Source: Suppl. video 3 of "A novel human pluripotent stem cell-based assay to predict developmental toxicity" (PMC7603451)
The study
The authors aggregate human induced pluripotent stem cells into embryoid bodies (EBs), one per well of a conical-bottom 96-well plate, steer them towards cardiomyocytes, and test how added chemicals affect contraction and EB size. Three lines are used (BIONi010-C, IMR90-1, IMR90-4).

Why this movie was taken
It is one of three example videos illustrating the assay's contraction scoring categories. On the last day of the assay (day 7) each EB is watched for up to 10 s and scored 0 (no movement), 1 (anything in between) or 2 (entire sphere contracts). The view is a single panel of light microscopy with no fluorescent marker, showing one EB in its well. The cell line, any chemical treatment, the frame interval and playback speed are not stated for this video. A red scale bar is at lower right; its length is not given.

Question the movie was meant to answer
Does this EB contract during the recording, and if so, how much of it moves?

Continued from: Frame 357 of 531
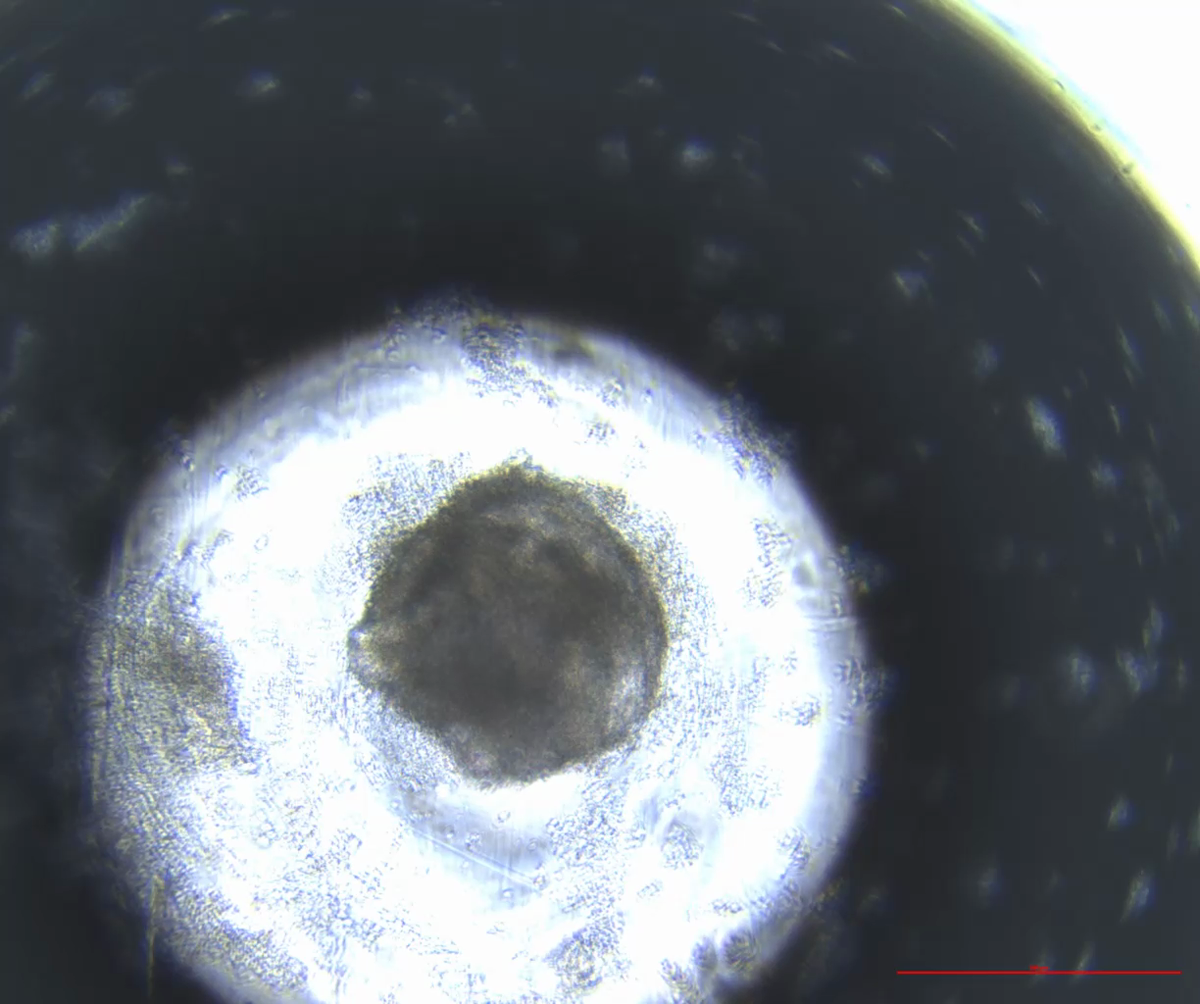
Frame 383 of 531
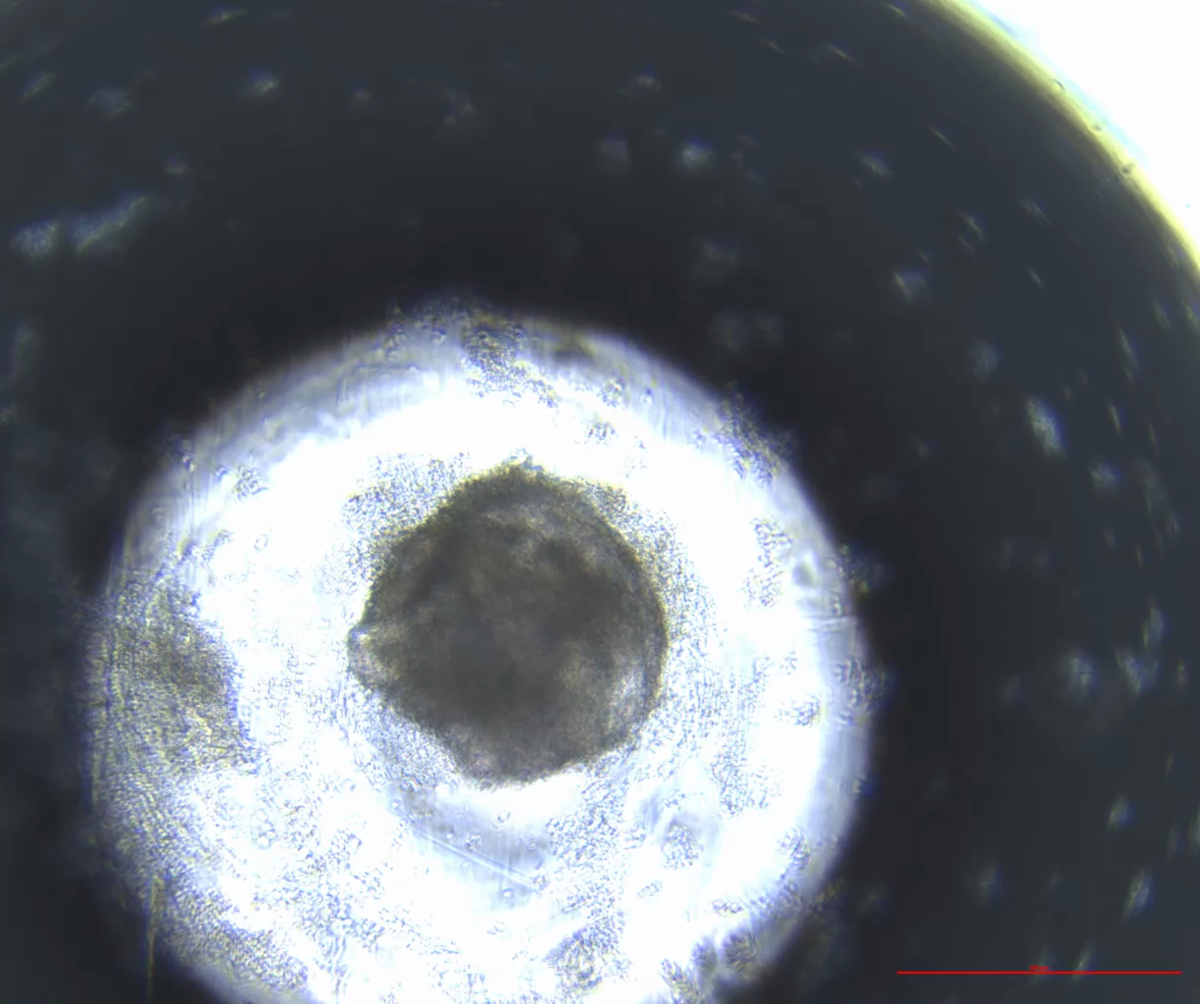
The bulge finishes relaxing and enters its rest phase. It is almost back by about frame 365, roughly 20 frames after this twitch began, and then holds its resting shape to the end of the interval. The remaining faint difference in its texture early in the interval is the tail of the recoil. The shed cells on the adjoining shoulder have also returned.

Full return after each beat means the contractile cells can clear calcium and release tension completely at this rate, with no build-up of resting tone. The contracted phase fills only about a fifth of each cycle, so brief or widely spaced views would mostly catch the tissue at rest and miss the beating. The rest of the sphere again shows no beat of its own.

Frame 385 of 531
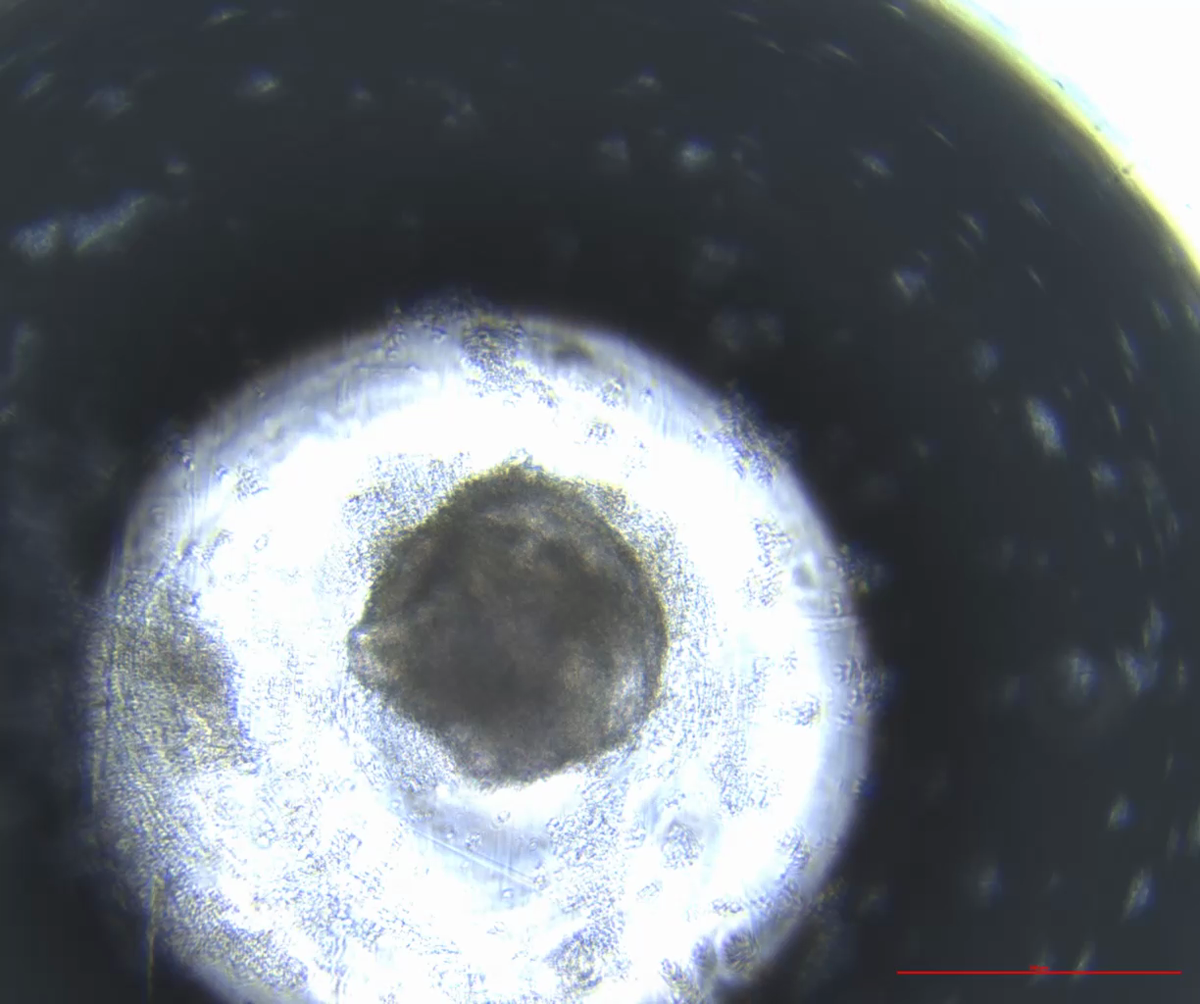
The embryoid body is in the rest phase between beats: the bulge holds its relaxed shape across these frames and no part of the sphere shortens. The largest differences lie at the well wall, where there is no tissue, so they point to a small disturbance of the whole view and say nothing about contraction.

The last twitch began about 40 frames ago, and earlier beats came 95 to 102 frames apart, so a quiet patch is expected here. Stillness at this point in the cycle does not weaken the case for partial beating.

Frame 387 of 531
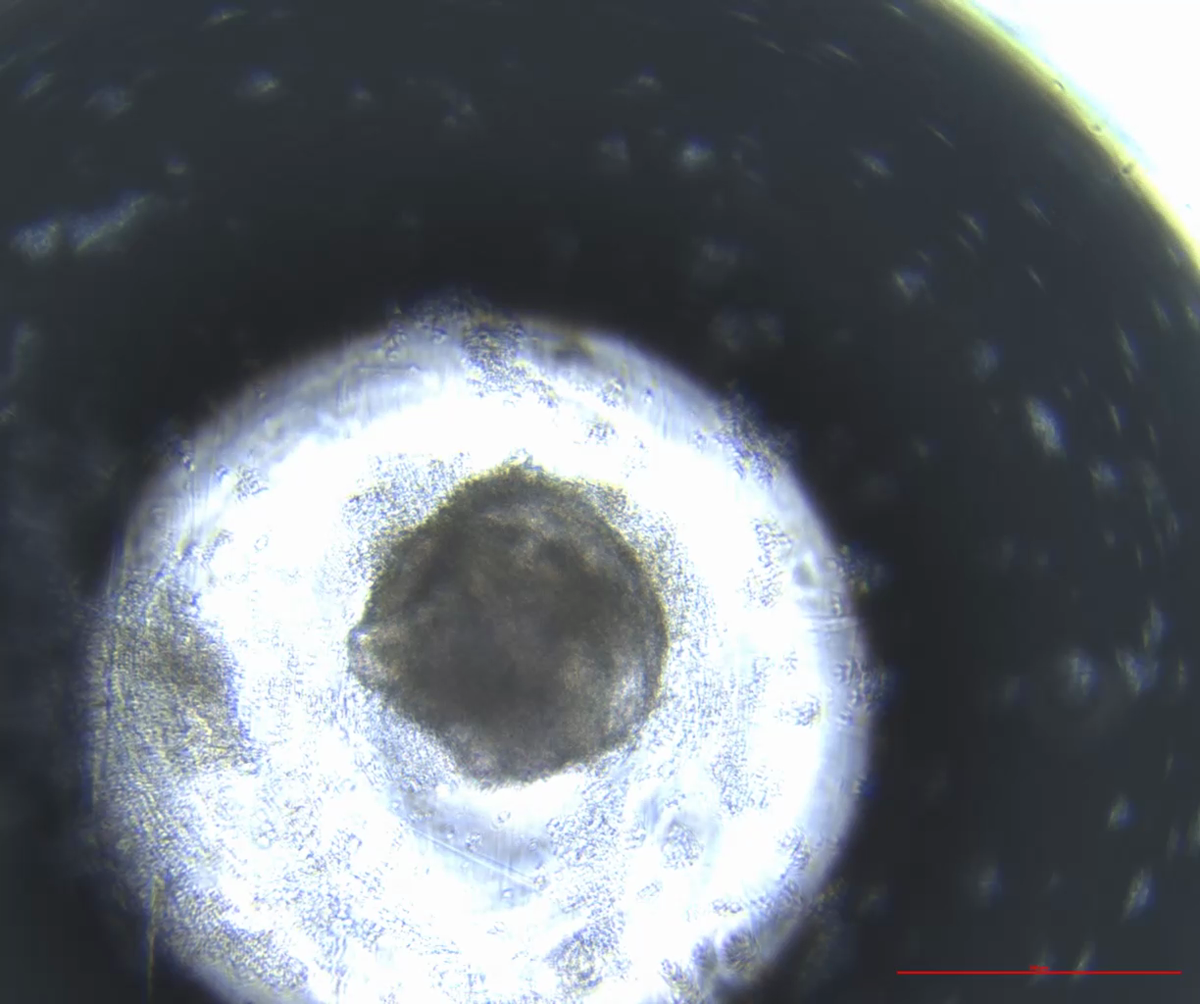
The bulge stays relaxed, and no local shortening occurs. Slight displacements of the sphere's outline come with larger ones along the well wall, so the plate or view is being jolted and the tissue is carried along.

A real twitch in this embryoid body looks different: it is strongest at the bulge, leaves the well wall still and takes some 20 frames to run its course. This brief shared movement has none of those features, so the patch is still resting between beats.

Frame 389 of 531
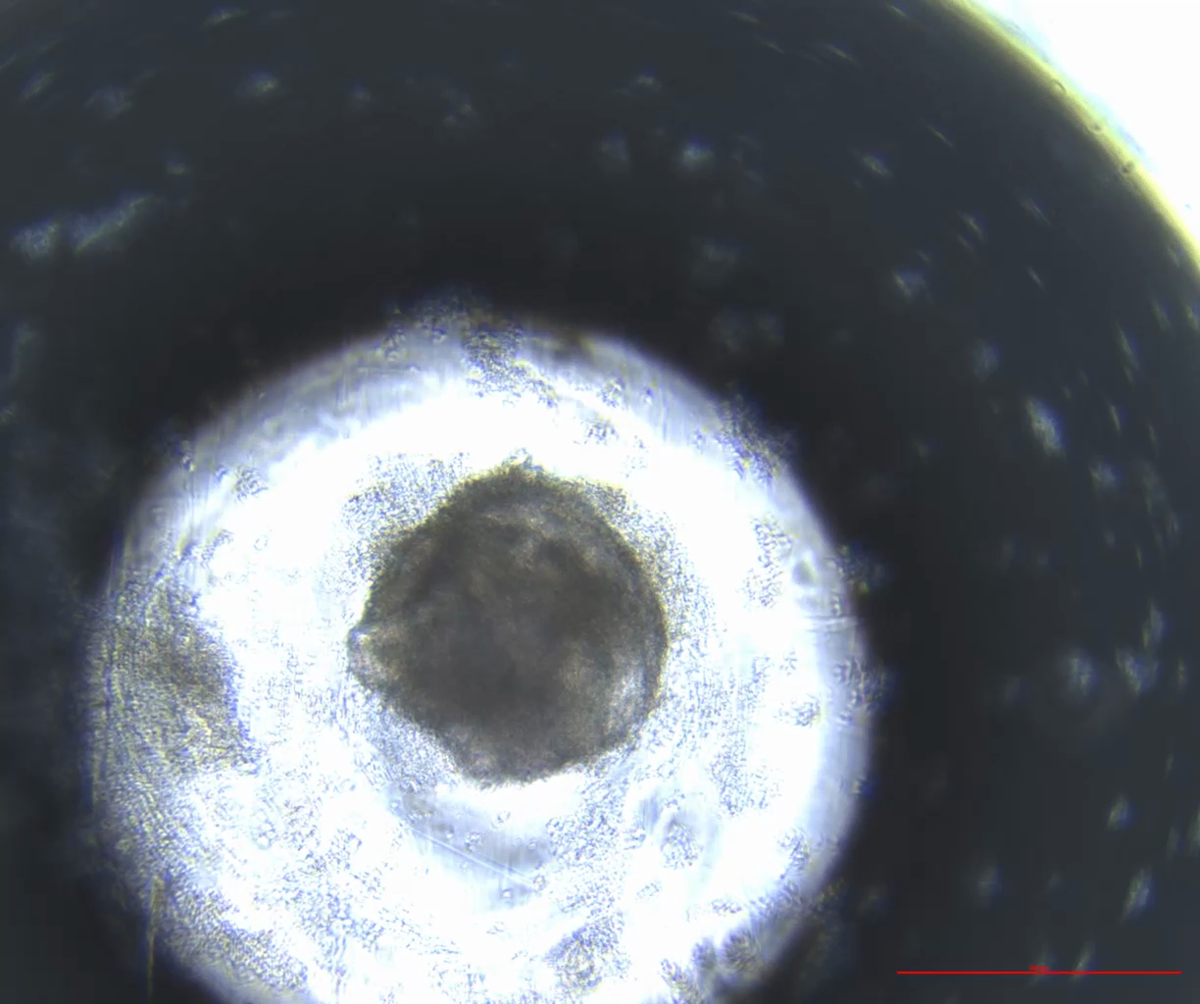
The patch at the bulge remains at rest. The movement that is present again affects the well wall most and has no focus in the tissue, so it is a continued jolt of the view and not a heartbeat-like event.

The jolt also does not trigger an early beat. Stretch can excite heart muscle in other settings, but nothing here suggests it did: the bulge shows no upstroke, and less than half of the usual cycle has passed since the last beat began.

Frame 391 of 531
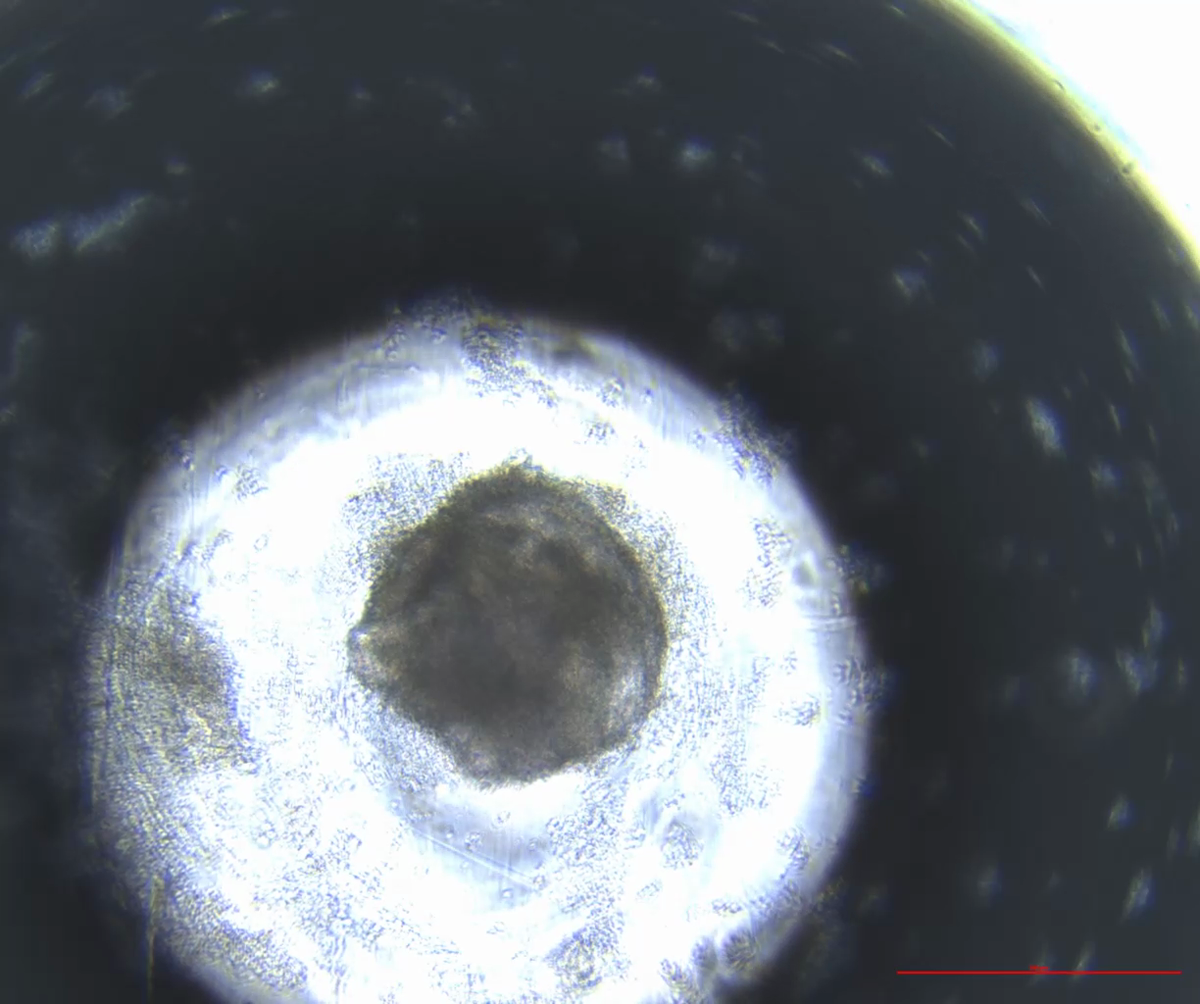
The bulge keeps its resting shape, and no other region of the embryoid body shortens. Small displacements by the well wall are subsiding, while the tissue shows no contraction of its own.

The patch is about 47 frames past its last onset, near the middle of its cycle. In spontaneously active cardiomyocytes, this is when the membrane drifts slowly back toward threshold with no mechanical sign. That electrical process is inferred here, since the movie reports movement only. The reading remains partial beating, with the tissue in a pause.

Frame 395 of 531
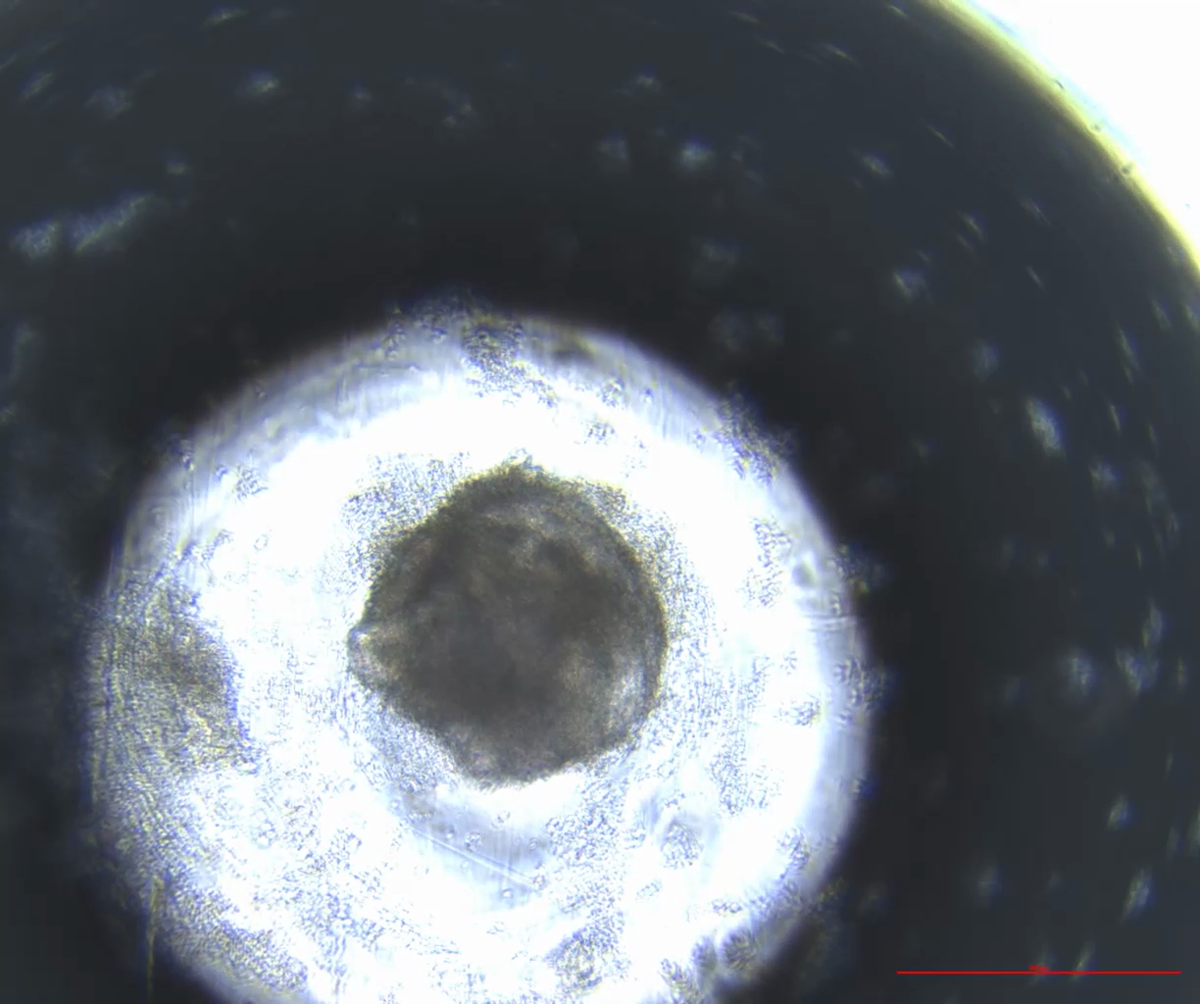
The embryoid body continues its rest phase: the bulge and the shed cells on the neighbouring shoulder hold their places through these frames, apart from tiny shifts shared with the well wall. Nothing shortens locally.

The pause is now about 50 frames from the last onset, roughly half of the usual cycle. A smooth, silent pause supports one regular pacemaker driving the patch, because several competing foci would be expected to produce irregular or extra beats. It gives no evidence on whether cardiomyocytes also lie silent elsewhere in the sphere.

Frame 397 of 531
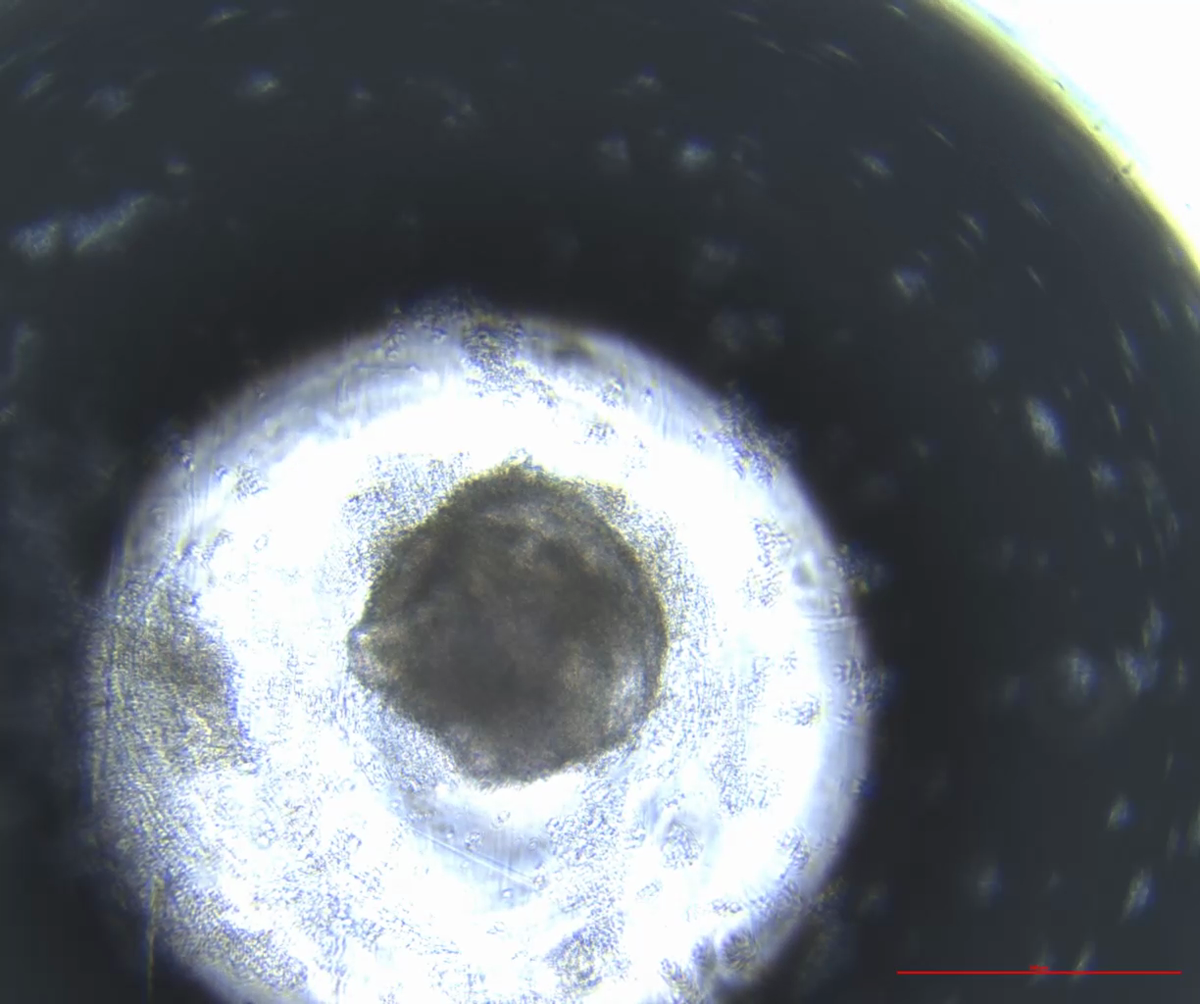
The bulge stays relaxed across these frames, and neither it nor any other part of the margin shortens. The interval falls inside the pause between beats, a little past its midpoint.

Because it is so short and so early relative to the next expected beat, its stillness was predictable from the rhythm already seen and changes nothing. The embryoid body is still best described as partly contracting.

